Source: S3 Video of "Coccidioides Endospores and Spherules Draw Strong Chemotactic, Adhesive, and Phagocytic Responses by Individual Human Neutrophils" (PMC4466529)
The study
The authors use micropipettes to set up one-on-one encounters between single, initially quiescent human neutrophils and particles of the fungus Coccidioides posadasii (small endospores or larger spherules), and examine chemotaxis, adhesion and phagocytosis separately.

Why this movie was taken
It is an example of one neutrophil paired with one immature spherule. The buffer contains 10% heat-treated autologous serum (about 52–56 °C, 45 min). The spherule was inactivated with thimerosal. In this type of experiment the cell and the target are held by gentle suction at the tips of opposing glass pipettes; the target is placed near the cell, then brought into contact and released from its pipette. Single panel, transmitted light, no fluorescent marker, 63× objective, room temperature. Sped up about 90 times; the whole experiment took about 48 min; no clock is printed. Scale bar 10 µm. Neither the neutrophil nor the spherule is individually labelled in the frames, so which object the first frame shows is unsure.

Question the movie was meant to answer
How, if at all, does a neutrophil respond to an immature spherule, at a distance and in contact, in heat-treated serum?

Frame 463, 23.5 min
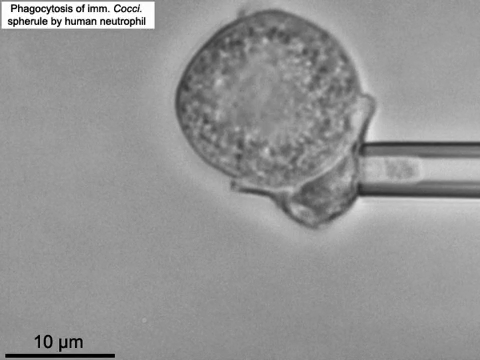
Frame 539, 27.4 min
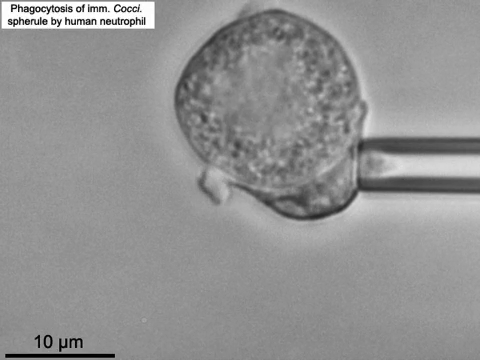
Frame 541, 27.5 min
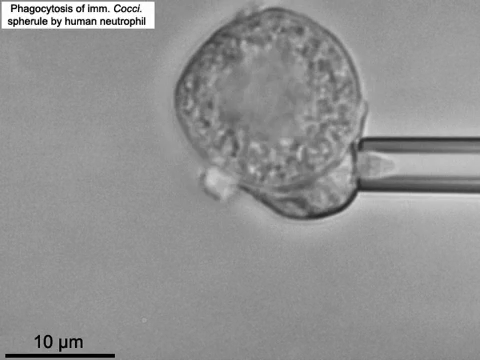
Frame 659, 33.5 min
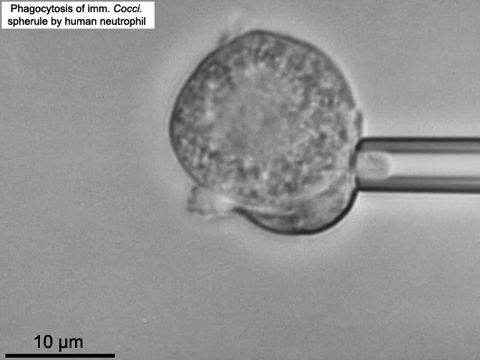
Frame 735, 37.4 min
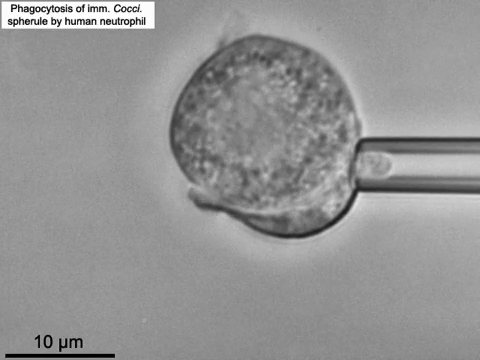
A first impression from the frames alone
The two cup margins take turns: large clear protrusions alternate between them for about 30 minutes, as if one active zone circulates or a resource is shared. Seen: the free margin swells at about 17.5-19.5 min and the pipette-side margin at about 21.6-23.3 min. The free margin lifts into a flap at about 26-27.5 min, and the pipette-side margin forms lobes at about 30.5-31.5 min. The free margin flaps again at about 32.9-34.8 min, the pipette-side margin swells at about 40.5-42.5 min, and the free margin swells once more toward 47.9 min. The largest protrusions therefore alternate in order, with gaps of roughly 6-14 min between successive large events on one side. Smaller events (a point on the pipette side at 28.5 min, small knobs on the free side at 37-38 and 43.5 min) blur the pattern. The notes call the margins out of step but do not list this order. Established: actin-based protrusions can travel laterally along cell edges, and limited membrane or actin can couple distant edges. Inference: either the margins compete for a shared resource, or one protrusive wave runs around the circular rim and is cut twice by the focal plane. With about seven events, chance alternation is not excluded.

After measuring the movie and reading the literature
Cup edges bulge repeatedly; turn-taking is probably chance
In one neutrophil trying and failing to swallow a much larger fungal spherule, the two visible edges of its cup bulged and retracted every 7 to 13 minutes, and the seven largest bulges swapped sides, but two independent edges could give that order and neither of two companion movies showed it.

The test that would settle this, 3D imaging of the whole cup rim with an actin or membrane label, cannot be run here. The test that could be run, correlation between the two edges, does not support turn-taking, though seven or eight events give it little power.

A pipette-held neutrophil spreads over an immature spherule too large to swallow. We aligned the movie to the spherule and measured how far each visible cup edge bulged beyond its outline. The lobes are genuine and well above the uncovered outline. Major peaks fall at about 19, 27, 35 and 48 min on the free side and 24, 31 and 42 min beside the pipette. Those seven alternate.

The order is fragile. Including a smaller free-side event at 43 min, or dropping the brief pipette-side event at 31 min, breaks it. The 31 min lobe was filmed during refocusing and coexists with a knob at the other edge. A third or more of circular shifts give as negative a correlation. Joint activity is slightly, not significantly, low at strict thresholds and as expected at a sensitive one.

Nor is alternation surprising. Two independent edges that each need minutes to recover often interleave. Simulated edges about as regular as these alternate perfectly in roughly a third to a half of seven-event runs; with memoryless timing only 4% do, and five gaps fix the regularity poorly.

Companion movies do not follow the rule (0 of 2, scored by eye). In S4 both edges carry lobes at once in nine consecutive sampled frames, and later one side, then the other, is active. The first cell in S5 also protrudes at both edges together. What recurs is local lobing, not the order.

The likeliest account is independent, refractory protrusion cycles round a stalled rim (about 70%, inferred). Counting against it are the reduced overlap at strict thresholds and a lagged correlation between the edges, which a circulating wave would also give but which any two similarly spaced traces can produce. Defocus cues to a wave's direction are spoiled by refocusing. Operator suction may contribute: the tongue in the pipette shortens abruptly at about 27 min.

The source passages and Figs 5, 6 and 8 show frustrated phagocytosis and cell flattening without describing margin dynamics. Repeated lamellipodia with about 10-minute cycles and travelling edge waves are known in other spreading cells, and competition between fronts in migrating neutrophil-like cells. This is an undescribed but ordinary instance in one cell; coupling between the edges is not shown.

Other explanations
(1) Competition between margins through tension, membrane or actin: about 12%. For: non-significantly reduced overlap; tension inhibiting extra neutrophil fronts is reported (abstract). Against: long simultaneous lobes in S4 and S5; no significant negative correlation. (2) One protrusive zone circulating round the rim, cut twice by the focal plane: about 8%. For: some lobes go from bright to dark as if crossing the plane; circumferential waves are known in spreading cells; F and P correlate when P is taken about 6-7 min after F (r about 0.7-0.85) and also about 12 min before it (r about 0.7). Against or undecided: any two traces with similar intervals give such lagged peaks, and the shift test contains these same alignments (95th percentile 0.6-0.76), so it is no independent test; bright-to-dark order is inconsistent and confounded by refocusing; S4/S5 simultaneity would need more than one zone. Not excluded without 3D. (3) Focus or pipette handling as main cause of the order: about 10%. For: many jumps, several at the 31 min P event; the tongue in the pipette is long at 20-26 min and shortens abruptly at about 27 min, near the switch from P to F; suction is set by movable reservoirs. Against: one coincidence only; most lobes develop smoothly between jumps.

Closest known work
Nearest: PMC3914813 (opened) reviews and models transient lamellipodia as excitable, refractory events lasting half a minute to many minutes, with cycles of about 10 min in epithelial cells, and cites lateral waves round spreading cells. Same: recurrent protrusion-collapse at similar period. Differs: flat substrates, no phagocytic rim, no two-margin order. What is left as new: only the description of such cycles at the rim of one neutrophil stalled on a spherule. PMC10150694 (opened): neutrophil-like HL60 fronts in forked channels compete via mechanical stretching; differs in that one front wins. PMC8585483 (opened): actin 'teeth' at the macrophage cup rim move in a coordinated way; no turn-taking in passages read. PMC9455874 (opened): human neutrophil phagocytic spreading modelled as axisymmetric; no rim heterogeneity in passages read. PMC12111861 (opened): circular actin waves in macrophage frustrated phagocytosis on flat surfaces, not two alternating margins. PMC4900667 (abstract only): membrane tension limits neutrophil actin fronts.

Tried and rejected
Global frame differences to find jumps. Polar kymograph at one height cut gives a clean-looking F P F P F P F picture, but other cuts and the correlation test weaken it. Lag correlation as evidence for a circulating wave: not used, because two traces with similar intervals give it anyway. Lobe brightness as a cue to direction of travel: confounded by focus changes. Image variance as a focus proxy was too flat to help.

